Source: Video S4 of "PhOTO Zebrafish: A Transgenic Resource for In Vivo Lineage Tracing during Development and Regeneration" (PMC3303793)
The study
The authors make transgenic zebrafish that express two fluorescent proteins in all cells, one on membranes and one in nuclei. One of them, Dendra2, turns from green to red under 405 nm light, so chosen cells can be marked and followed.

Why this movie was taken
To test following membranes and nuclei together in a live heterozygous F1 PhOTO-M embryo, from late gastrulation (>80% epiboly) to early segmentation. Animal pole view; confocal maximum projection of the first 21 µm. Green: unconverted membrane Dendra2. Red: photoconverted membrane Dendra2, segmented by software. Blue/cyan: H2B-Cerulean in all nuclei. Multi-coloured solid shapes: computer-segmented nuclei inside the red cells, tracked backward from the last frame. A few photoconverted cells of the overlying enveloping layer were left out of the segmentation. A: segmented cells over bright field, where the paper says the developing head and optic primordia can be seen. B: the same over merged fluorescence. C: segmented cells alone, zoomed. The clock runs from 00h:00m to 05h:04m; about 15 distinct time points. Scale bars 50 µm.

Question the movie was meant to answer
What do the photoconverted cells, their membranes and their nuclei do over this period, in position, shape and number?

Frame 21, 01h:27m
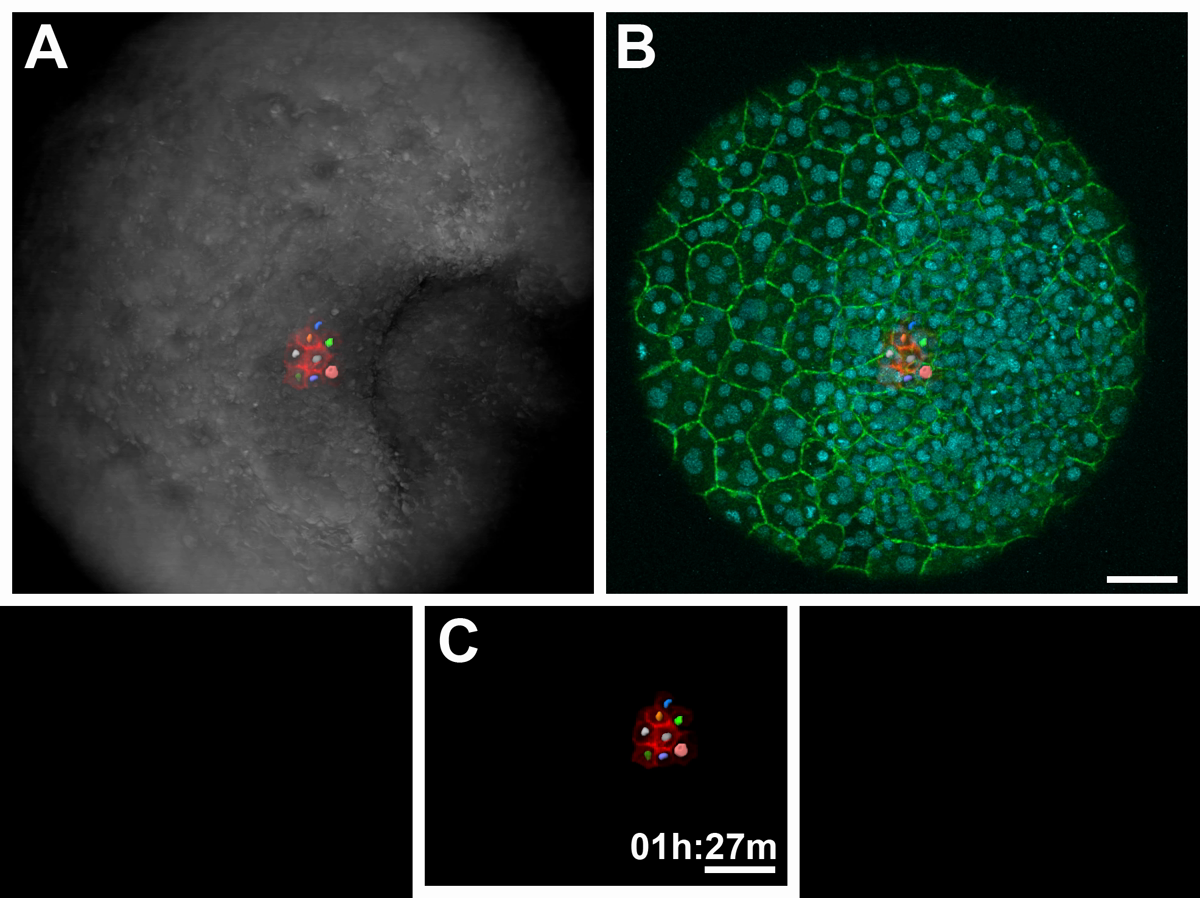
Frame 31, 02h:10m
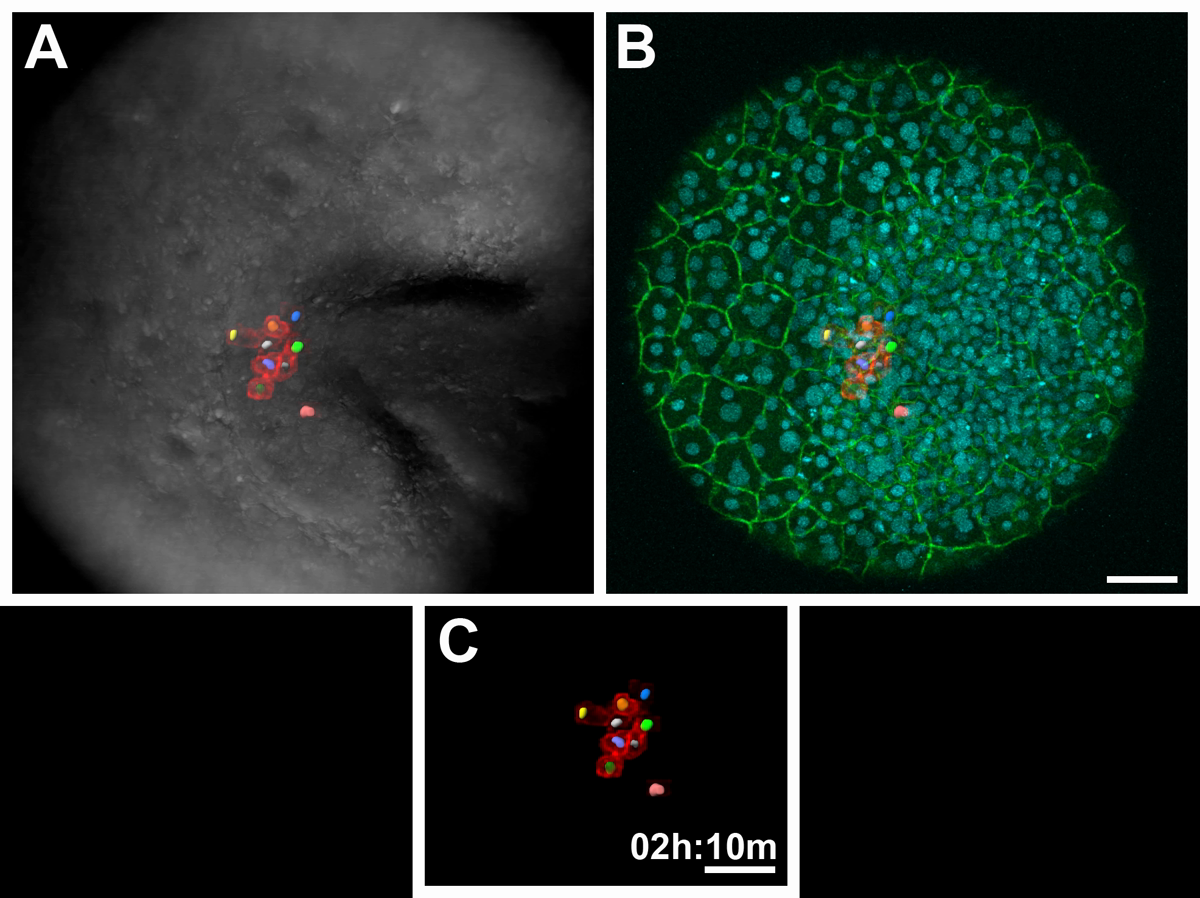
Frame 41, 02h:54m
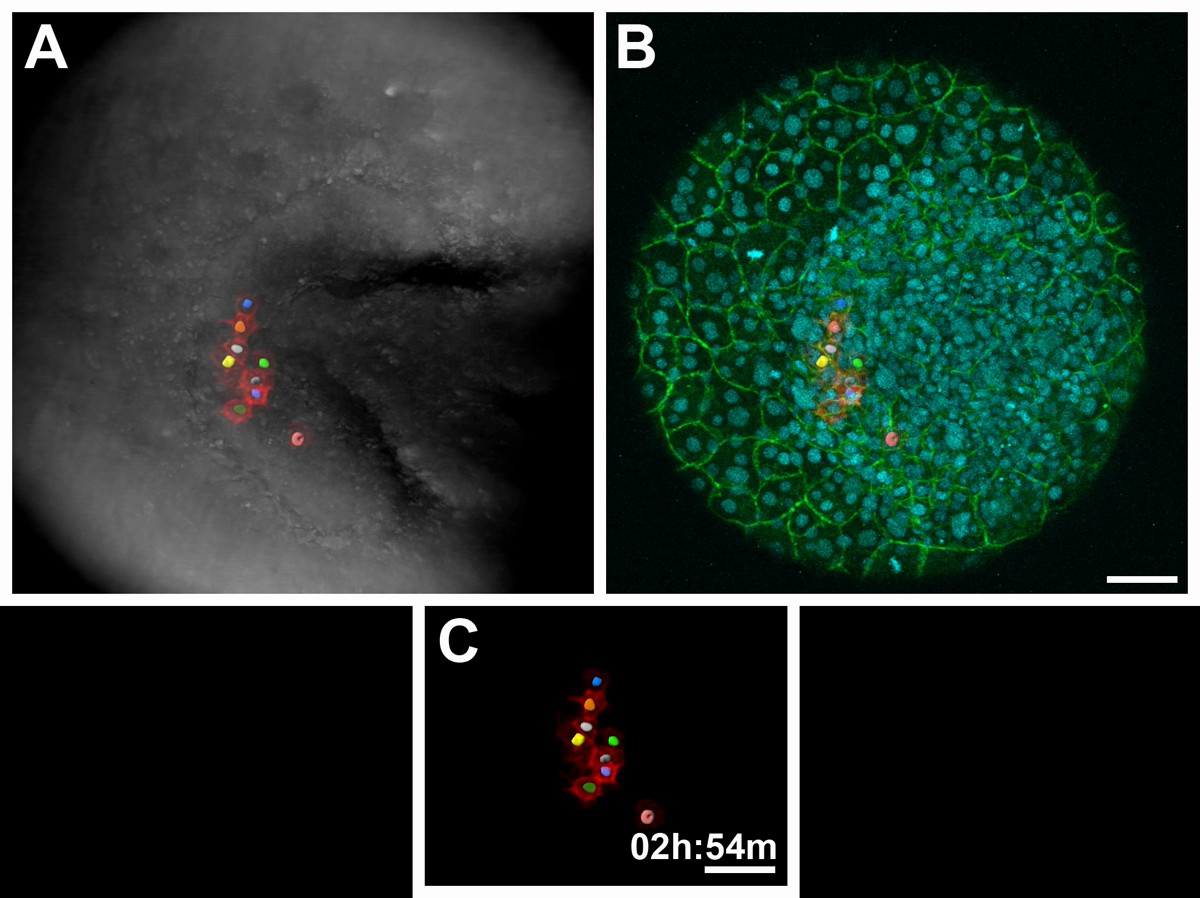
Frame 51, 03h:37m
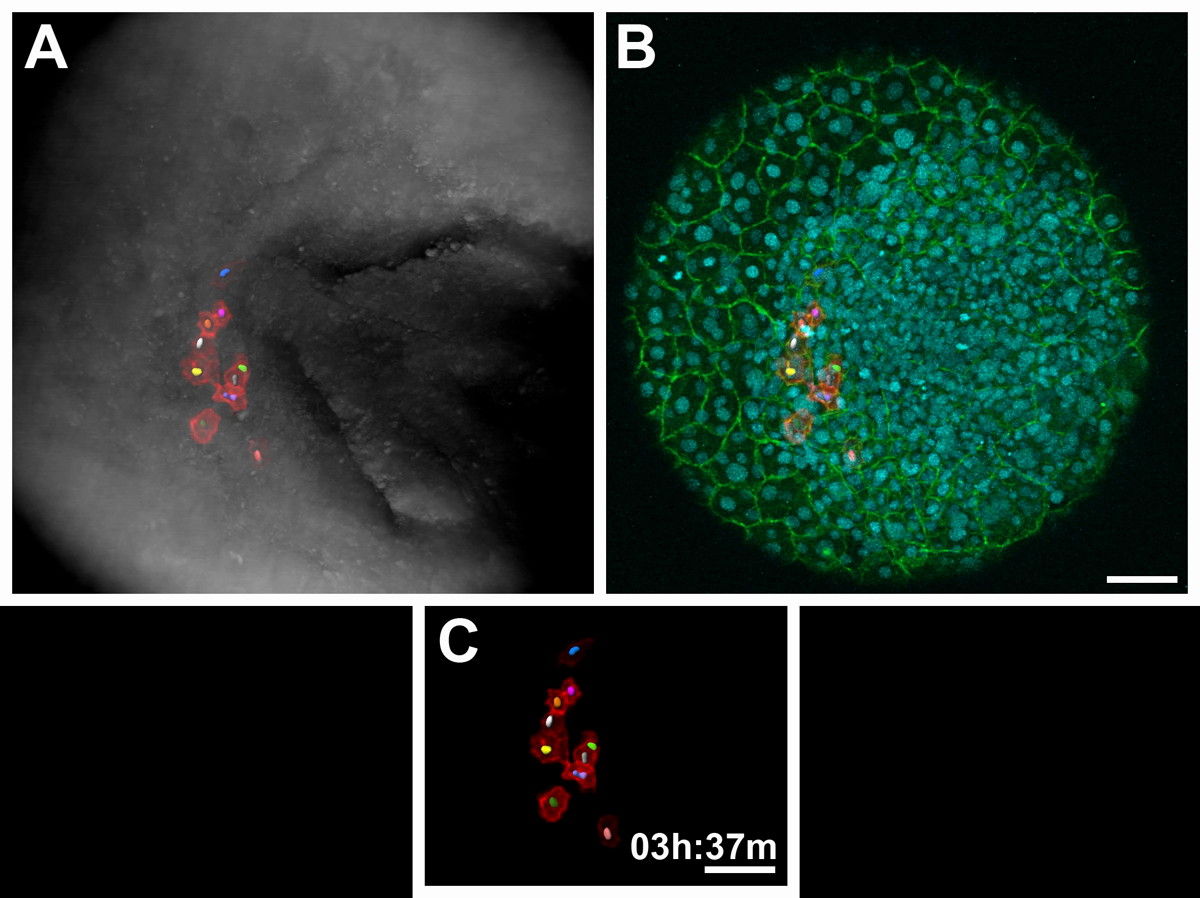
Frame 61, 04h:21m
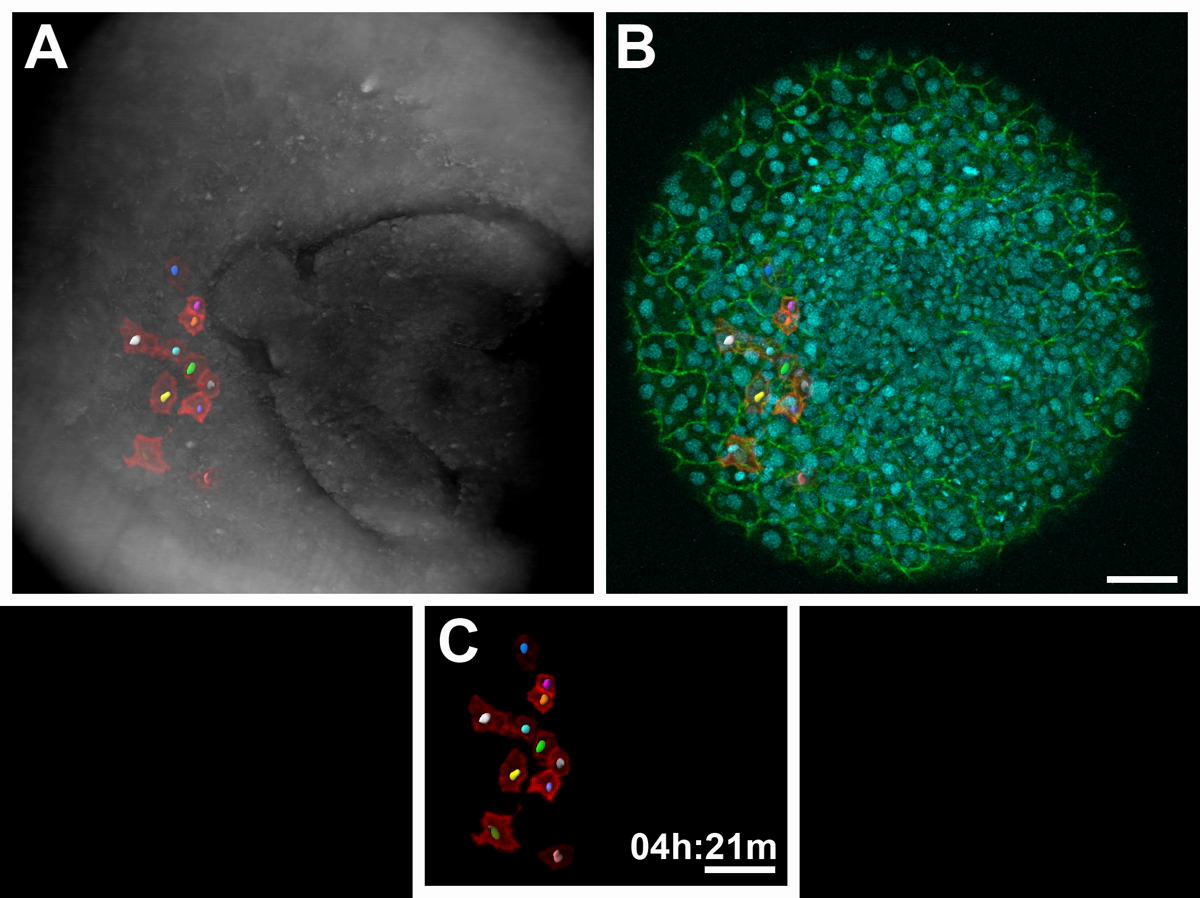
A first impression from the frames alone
The marked cells disperse but keep their side-to-side order, so the group looks stretched rather than mixed. Ranked across the head at 01h:27m and again at 05h:04m, the seven cells followed throughout keep nearly the same order. The same cells hold the two sides, with only local swaps. The straggler also stays on its own side, and by 02h:10m it is the outermost cell there. My rough position readings give about a threefold lateral stretch, with final position closely tracking starting position. Front-to-back order is kept less well. Neighbour exchange and sister separation could therefore be local events within an orderly expansion that preserves a coarse positional map. This weakens the summary's suggestion of general clonal mixing. Sheet stretch is an inference. The tracks were made by software, backward from the last frame, and linking nearest nuclei could itself favour preserved order.

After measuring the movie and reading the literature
Marked cells spread sideways, mostly keeping their order
In one zebrafish embryo, seven marked cells in front of the forming head spread sideways about threefold while 18 of their 21 pairwise side-to-side orders stayed the same, but a later-arriving eighth cell crossed much of the group and the tracks were made by software.

Whether the tissue sheet stretches is untested here: tracking of unmarked nuclei failed its own control, and no other embryo in the paper has a comparable patch. What follows concerns seven to eleven software-tracked nuclei in one embryo.

The marked patch starts as a tight cluster, moves ahead of the forming head and opens sideways. The paper says so: the cells 'move apart laterally'. The new question is whether they do so in order.

The seven nuclei present at both 01h:27m and 05h:04m mostly do. Final side-to-side position follows starting position with slope 3.05, r 0.94 and Spearman 0.86; 18 of 21 pairs keep their order, against 14 of 21 front-to-back. The straggler is outermost from 01h:49m to 04h:43m but absent at 05h:04m. One cell clearly breaks the pattern: yellow, first seen at 02h:10m, ends up to 55 µm on the other side of cells it began beyond.

Rank order is weak proof, because nearest linking alone gives a Spearman this high in 21% of simulated walks. Stronger are the following. Sideways velocity rises with position in 12 of 14 intervals. Random steps of the measured size would spread the cells to 21 µm, not 42, and reassigning displacements rarely gives so steep a slope (0.5%). From 01h:27m the two end cells remain dim in red, a label independent of the nuclear links. Brightness does not verify the inner cells.

The interpretation is therefore only partly supported. Individual motion (4.3 µm per step) is as large as the fitted stretch (3.8 µm). Without the three outer cells the gradient is slight (R2 0.07). Most spreading of the group is done by about 04h:00m, but the inner cells do not clearly share that stop. Outward migration of a few cells remains a fair rival, and linking a smaller one.

The nearest paper opened, PMC8481280, maps transient medio-lateral expansion at these stages in averaged domains. Coherent movement is known in the neural plate (PMC4022452). What is left is single-cell order in seven cells in front of one embryo's head: a new case of a known kind, of modest interest, needing a two-patch experiment.

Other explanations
1. Independent, outward-biased persistent migration, led by the outer cells, with no tissue stretch (about 22%). For: lag-1 velocity correlation 0.32; weak inner gradient; yellow's crossing. Against: displacement follows starting position (r 0.89, n=7) and the gradient survives loss of two end cells. Seven cells cannot separate this cleanly from stretch.

2. Software linking creates the order (about 15%). For: in random walks relinked by nearest distance, mean Spearman rises from 0.28 to 0.61; a value as high as observed occurs in 21%, a slope as steep in 15%, an r as high in 2.4%. Green's local red brightness jumps from 97 to 176 between 03h:16m and 03h:37m, and inner brightness is not well conserved. Against: dim end cells keep their places from 01h:27m; optimal assignment agrees with the links in 13 of 14 steps (partly circular; exception grey/purple); the simulated steps (about 14 µm) exceed the measured 5.8 µm.

3. Pure random dispersal along the side-to-side axis (under 3%): against it, a check.

4. Display or drift artefact (small): scale constant, common drift of about 12 µm per step removed in every fit. Projection of a curved surface could distort front-to-back positions. The greater number of front-to-back swaps (36 against 11 of 390) is partly expected, because that spread is smaller.

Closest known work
Nearest: PMC8481280 (opened, passages): whole-embryo strain maps from mid-epiboly to early segmentation. Same: regional expansion at these stages, including a pair of medio-lateral expansions flanking the dorsal compaction, transient to 11 hpf. Differs: averaged domains; no single-cell order in a patch in front of the head. What is left as new is only that single-cell order, in seven cells of one embryo.

PMC4022452 (opened, passages): neural plate cells move as a coherent tissue and keep relative depth positions; convergence, not spreading.
PMC7375831 (opened, passages): photoconverted non-neural ectoderm at the anterior neural plate border; fate, not order.
PMC5749950 (opened, passages): backtracked anterior preplacodal cells from 12 hpf; later, overlapping pools.
PMC7531155 (opened, passages): review arguing for midline mixing in the eye field; another tissue.
PMC7416079 (opened, passages): strong mixing in early explants; earlier stage.
PMC5576075 (not opened, abstract): cell mixing in the tailbud.

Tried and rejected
Image-correlation tracking of unmarked nuclei (Video S3): failed its positive control, so used neither way. Rank order against a diffusive null: P 0.046, too weak alone. Relinking simulation: rank order alone is not proof. 2D affine fits: sideways factor 3.2, few degrees of freedom. Fits from 00h:00m to 04h:43m (n=6, slope 6.2, Spearman 0.94): set aside because salmon's early brightness does not match its later one. Video S1 as a replicate: no compact patch.

